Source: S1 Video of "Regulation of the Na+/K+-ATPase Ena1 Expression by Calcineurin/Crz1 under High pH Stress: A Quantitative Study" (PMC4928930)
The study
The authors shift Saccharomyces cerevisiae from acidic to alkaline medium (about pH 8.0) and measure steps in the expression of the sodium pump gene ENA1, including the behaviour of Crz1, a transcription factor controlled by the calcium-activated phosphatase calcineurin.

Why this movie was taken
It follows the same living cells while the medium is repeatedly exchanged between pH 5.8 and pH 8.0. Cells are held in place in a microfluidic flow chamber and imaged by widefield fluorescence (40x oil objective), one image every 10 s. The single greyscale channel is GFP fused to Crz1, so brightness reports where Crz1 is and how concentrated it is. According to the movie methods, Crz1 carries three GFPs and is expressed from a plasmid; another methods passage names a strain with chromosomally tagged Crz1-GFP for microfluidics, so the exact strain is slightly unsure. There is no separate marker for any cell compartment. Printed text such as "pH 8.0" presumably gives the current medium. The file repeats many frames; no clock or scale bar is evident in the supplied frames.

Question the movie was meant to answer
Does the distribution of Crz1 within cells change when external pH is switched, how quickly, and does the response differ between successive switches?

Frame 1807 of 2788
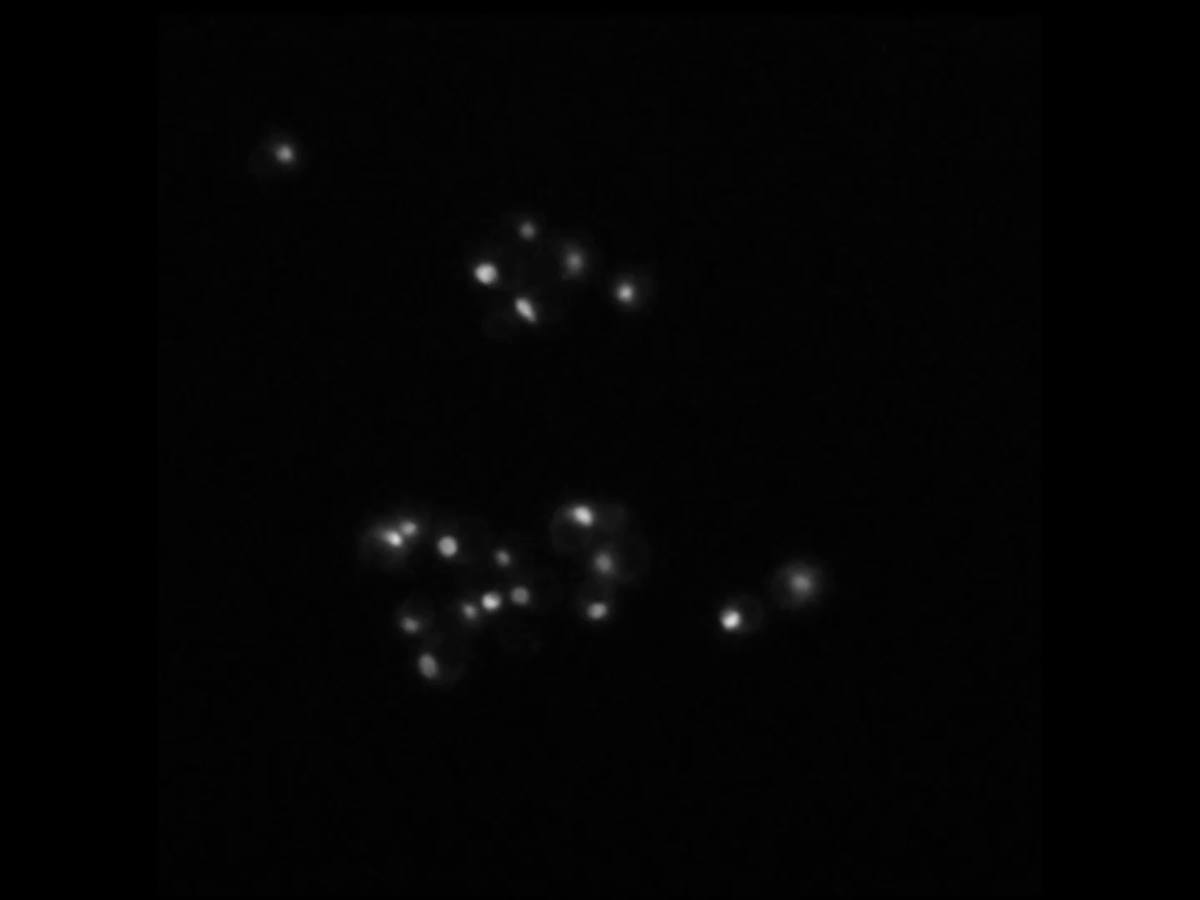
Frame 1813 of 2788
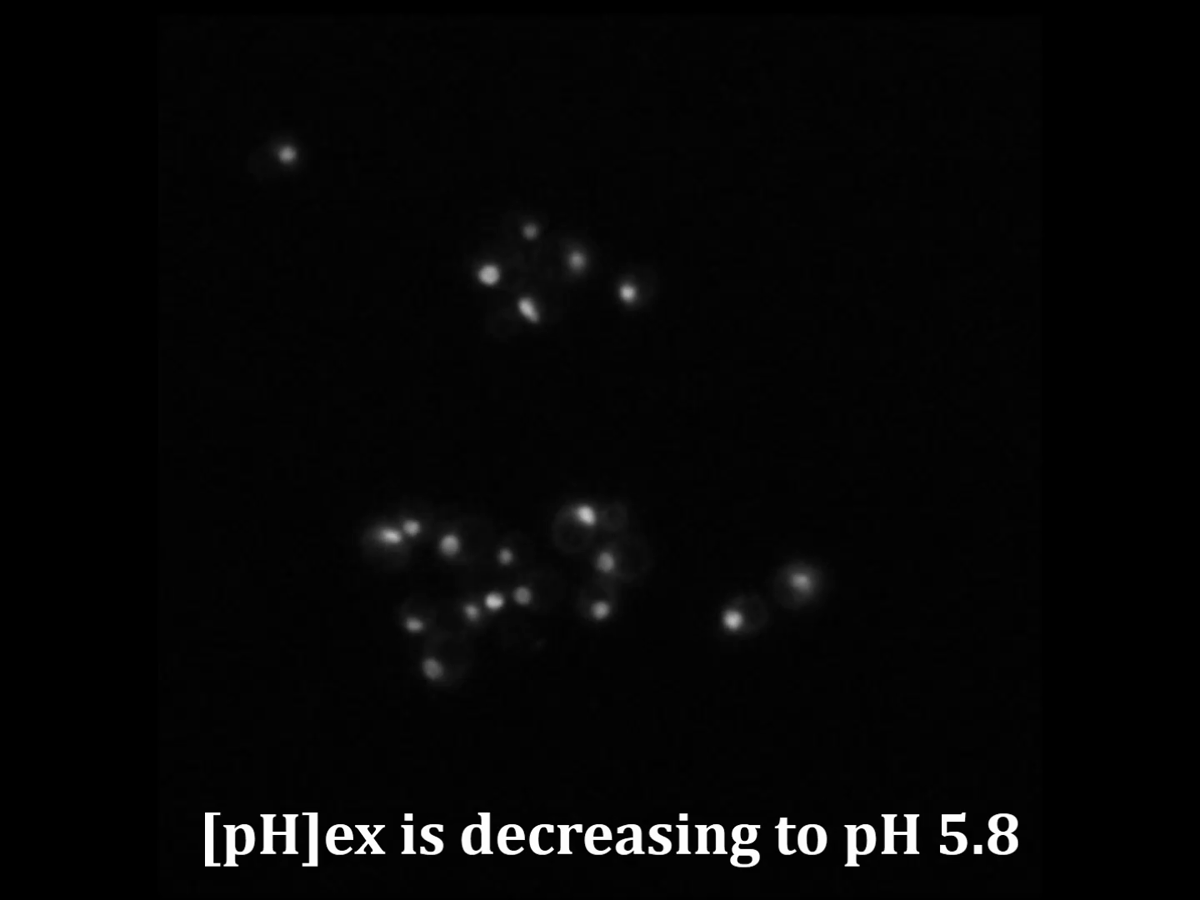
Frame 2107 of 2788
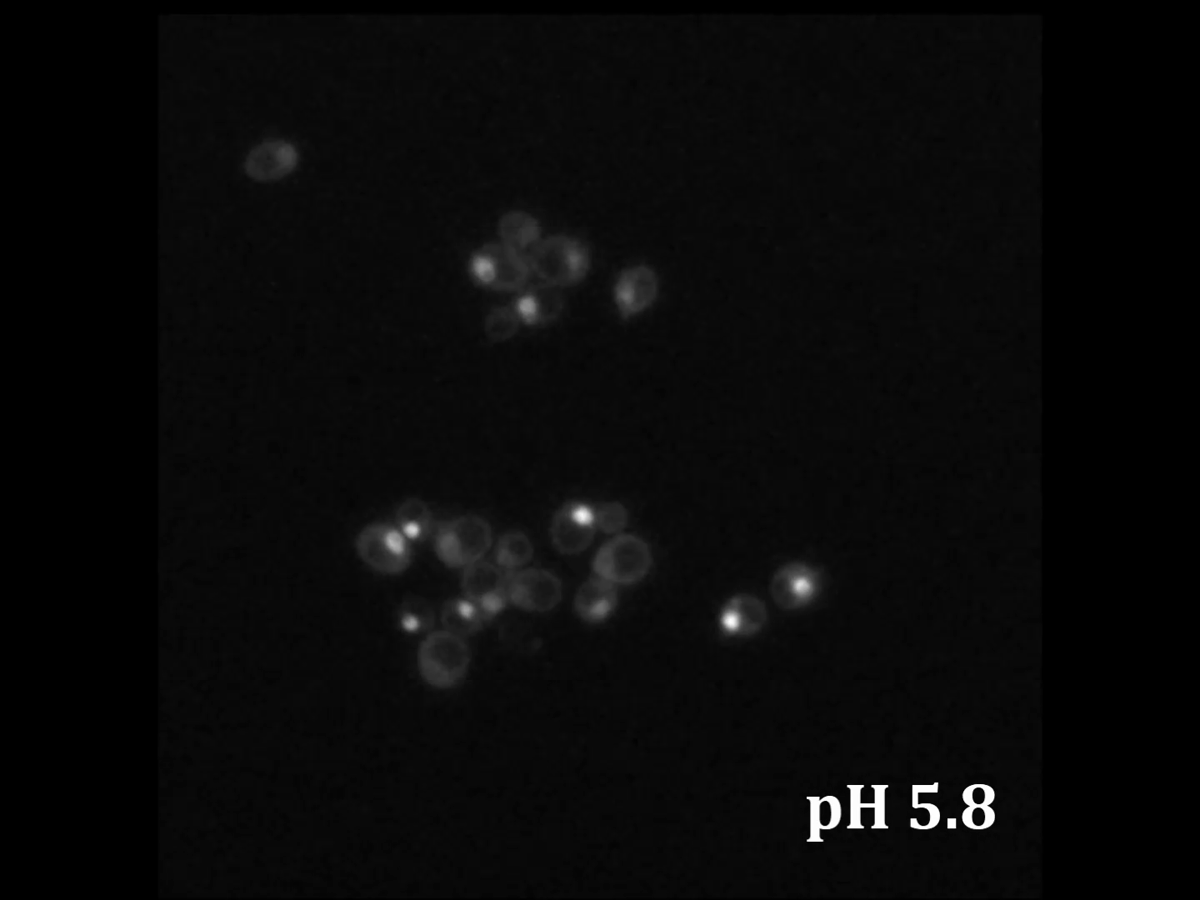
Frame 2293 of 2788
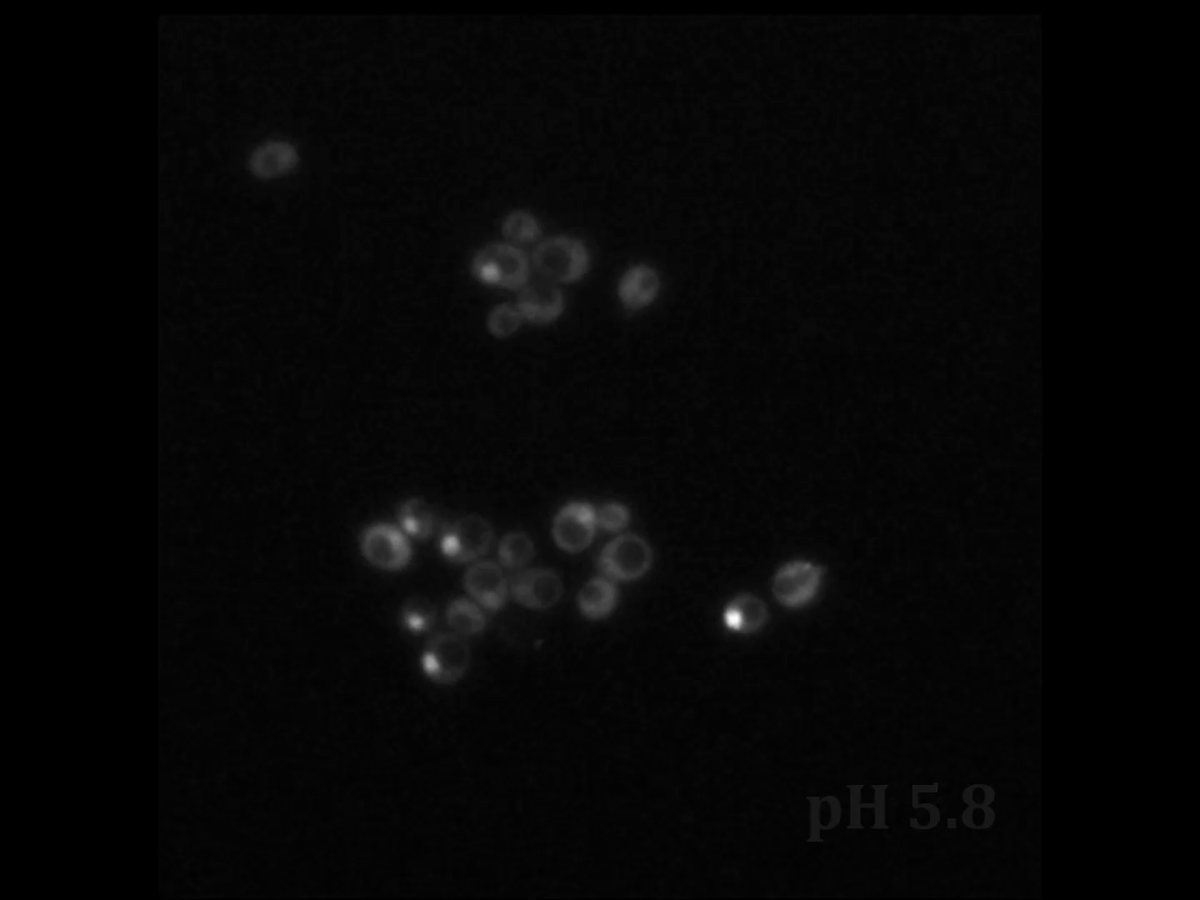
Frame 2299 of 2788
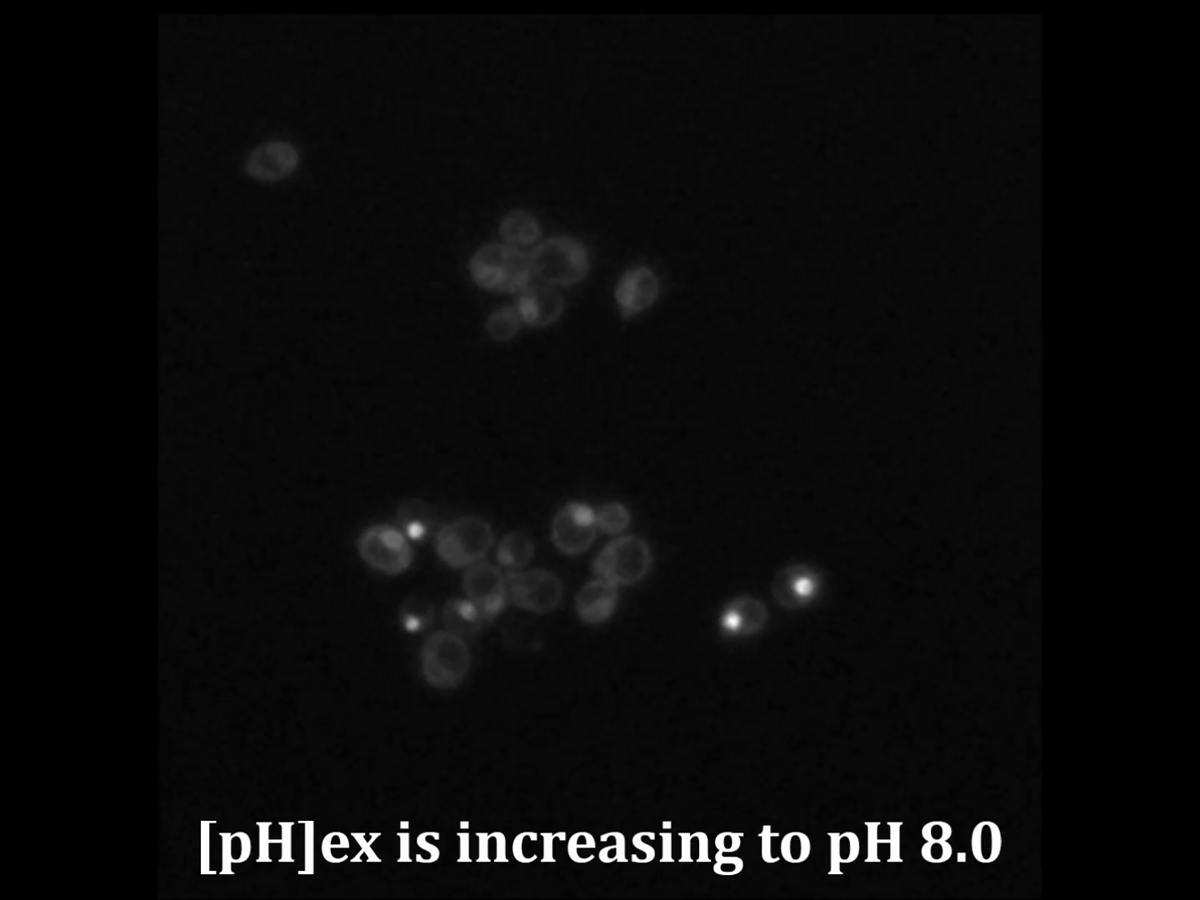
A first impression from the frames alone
One cell gains a brighter, more compact Crz1 focus during acid return, then stays nuclear. In the frames this cell lags in import at the first two exposures and becomes diffuse by 1091-1147. In the second acid period its hazy focus becomes brighter and more compact (1861-2246) while most cells refill their cytoplasm, and it is still nuclear at the third alkaline label. It therefore runs opposite to the population in the same flow, and opposite to its own first cycle. Inference: delayed calcium release, a spontaneous or light-driven calcineurin episode, or failing export or calcium homeostasis. Rotation or refocusing of a tall cell could explain the compaction. It explains retention over some 50 images less well, because the cytoplasm also stays depleted.

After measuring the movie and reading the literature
One yeast cell kept Crz1 nuclear after stress
After the second return to acid medium, one yeast cell kept the stress regulator Crz1 in its nucleus while most cells released it, but six of the other nineteen measurable cells also kept some, and most of this cell's apparent sharpening can be refocusing.

Nothing in this movie can test the cause: there is no dark control, calcium reporter, calcineurin inhibitor, nuclear marker or Z-stack. What follows separates what is seen from what is inferred.

Crz1 enters the yeast nucleus when calcineurin dephosphorylates it and should leave when the calcium signal ends. The claim is that one cell, N, ran against the population during the second acid return.

The retention is seen. Contrast is rescaled between images, so I used within-cell ratios. N returned to its starting peak/mean in the first acid phase (1.9, from 5.2) but held 4.4-5.2 through the second, with far cytoplasm about half the cell mean, over roughly 60 distinct images. Blurring cannot turn a released cell into this or the reverse.

The "gain" mostly fails. Blurring N's late sharp images to the width they had in alkaline medium removes about 60-90% of the peak rise, and light in a wider aperture rose only from 0.39 to 0.47 of the cell, dipping on the way.

"One cell" also fails. Seven of 20 usable regions, including N, retain at the end of the second acid phase, against four of 20 in the first. D2, diffuse the first time, keeps nearly everything the second time; D2 and K also brighten late. Across the field, 18 of 20 regions have a more depleted cytoplasm after the second return, and this holds without N. Two cells, D1 and D3, go the other way. So N is the extreme of a field-wide slowing with scatter between cells. The lag in N's import is supported in both early exposures by cytoplasmic depletion, but by focus half-rise only in the first.

One image, frames 2286-2291, belongs near 1411 and shows N falsely diffuse.

The cause is inferred. Accumulated blue light is a strong candidate: this movie used 450-490 nm every 10 s, and continuous light in that band holds Crz1 in the nucleus after tens of minutes. But dose is unknown, exposure was intermittent, two cells oppose it, E1 and B4 were still releasing late, and light rises together with cycle number. Further concentration in the third alkaline phase argues against death. A single burst of about 2 min is too short.

The source says Crz1 returned to the cytosol within 1-2 min of acidification and cites this movie. Fig 2 shows one alkaline shift, Fig 3 total Crz1; neither shows acid return. What is left as new is small: incomplete release after acidification, counted in one field, qualifying that sentence.

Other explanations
1. Refocusing or rotation. As main source of the 'brighter, more compact' look: about 85%; blur test reproduces about 60-90% of the peak rise, with width and position shifts. As explanation of retention: under 3%; no blur tried makes the retained state look released, or the reverse.
2. Single spontaneous calcium burst. For: unsynchronised pulses are known. Against: the source gives about 2 min per burst; N holds about 10 min into the next alkaline phase. About 10%; a train of bursts or sustained calcium is not excluded.
3. Failed export, calcium homeostasis fault or damage. For: retention lasts and the movie ends with N nuclear. Against: normal release in acid-1, further concentration in alkaline-3. About 15%; untested.
4. History of alkaline cycles rather than light. For: 18 of 20 regions release less the second time. Against: cannot be separated from light; D1 and D3 go the other way. About 12%.
5. Uneven medium exchange. Not measured. Against: adjacent M refills in part (0.28 to 0.49). About 5%.
6. Display or frame-order artefact. One misplaced image and rescaled contrast, but ratios hold over dozens of images. About 2%.
(Rivals 1-3 overlap with the main account and are not exclusive.)

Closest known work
Nearest opened: PMC3546054 (passages). Same: Crz1-GFP, 450-490 nm light, lasting calcineurin-dependent nuclear localisation, cell-to-cell spread. Differs: continuous light, no pH cycling. What is left as new: failure or slowing of Crz1 release after acid return, in 7 of 20 regions of one field at the second return.
PMC6385971 (passages opened): stochastic calcium bursts and Crz1 pulses of minutes under constant calcium, with blue light deliberately limited. Differs: shorter pulses, no acid return.
PMC4928930 (source, opened): variable nuclear retention at alkaline pH; states prompt release on acidification.
PMC4992276 (keyword passages only): Crz1 promoter recruitment at high pH; no single-cell release data in what was read.
PMC8457507 (abstract only, not opened): stochastic Crz1 pulsing and its disordered region.

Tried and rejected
Watershed segmentation gave badly unequal areas; replaced by hand-placed circles. A check gave no output. Absolute brightness rejected because contrast is rescaled. Of 23 circles, Hn, B5 and E2 were dropped from the counts (a nucleus-only circle and two small cells), leaving 20. Wholesale reordering was tested by all-against-all correlation: only 2286-2291 has a better match elsewhere; 1506-1511 is discontinuous without one. Retention counts depend on threshold: far cytoplasm alone below 0.60/0.65/0.70/0.75/0.80 gives 2/3/4/5/5 in acid-1 and 6/7/8/8/10 in acid-2; the direction holds at every threshold. D2's acid-1 retention score was discarded as a denominator artefact. My first statement that N's import lag holds only in exposure 1 was narrowed: a second metric supports it in both.

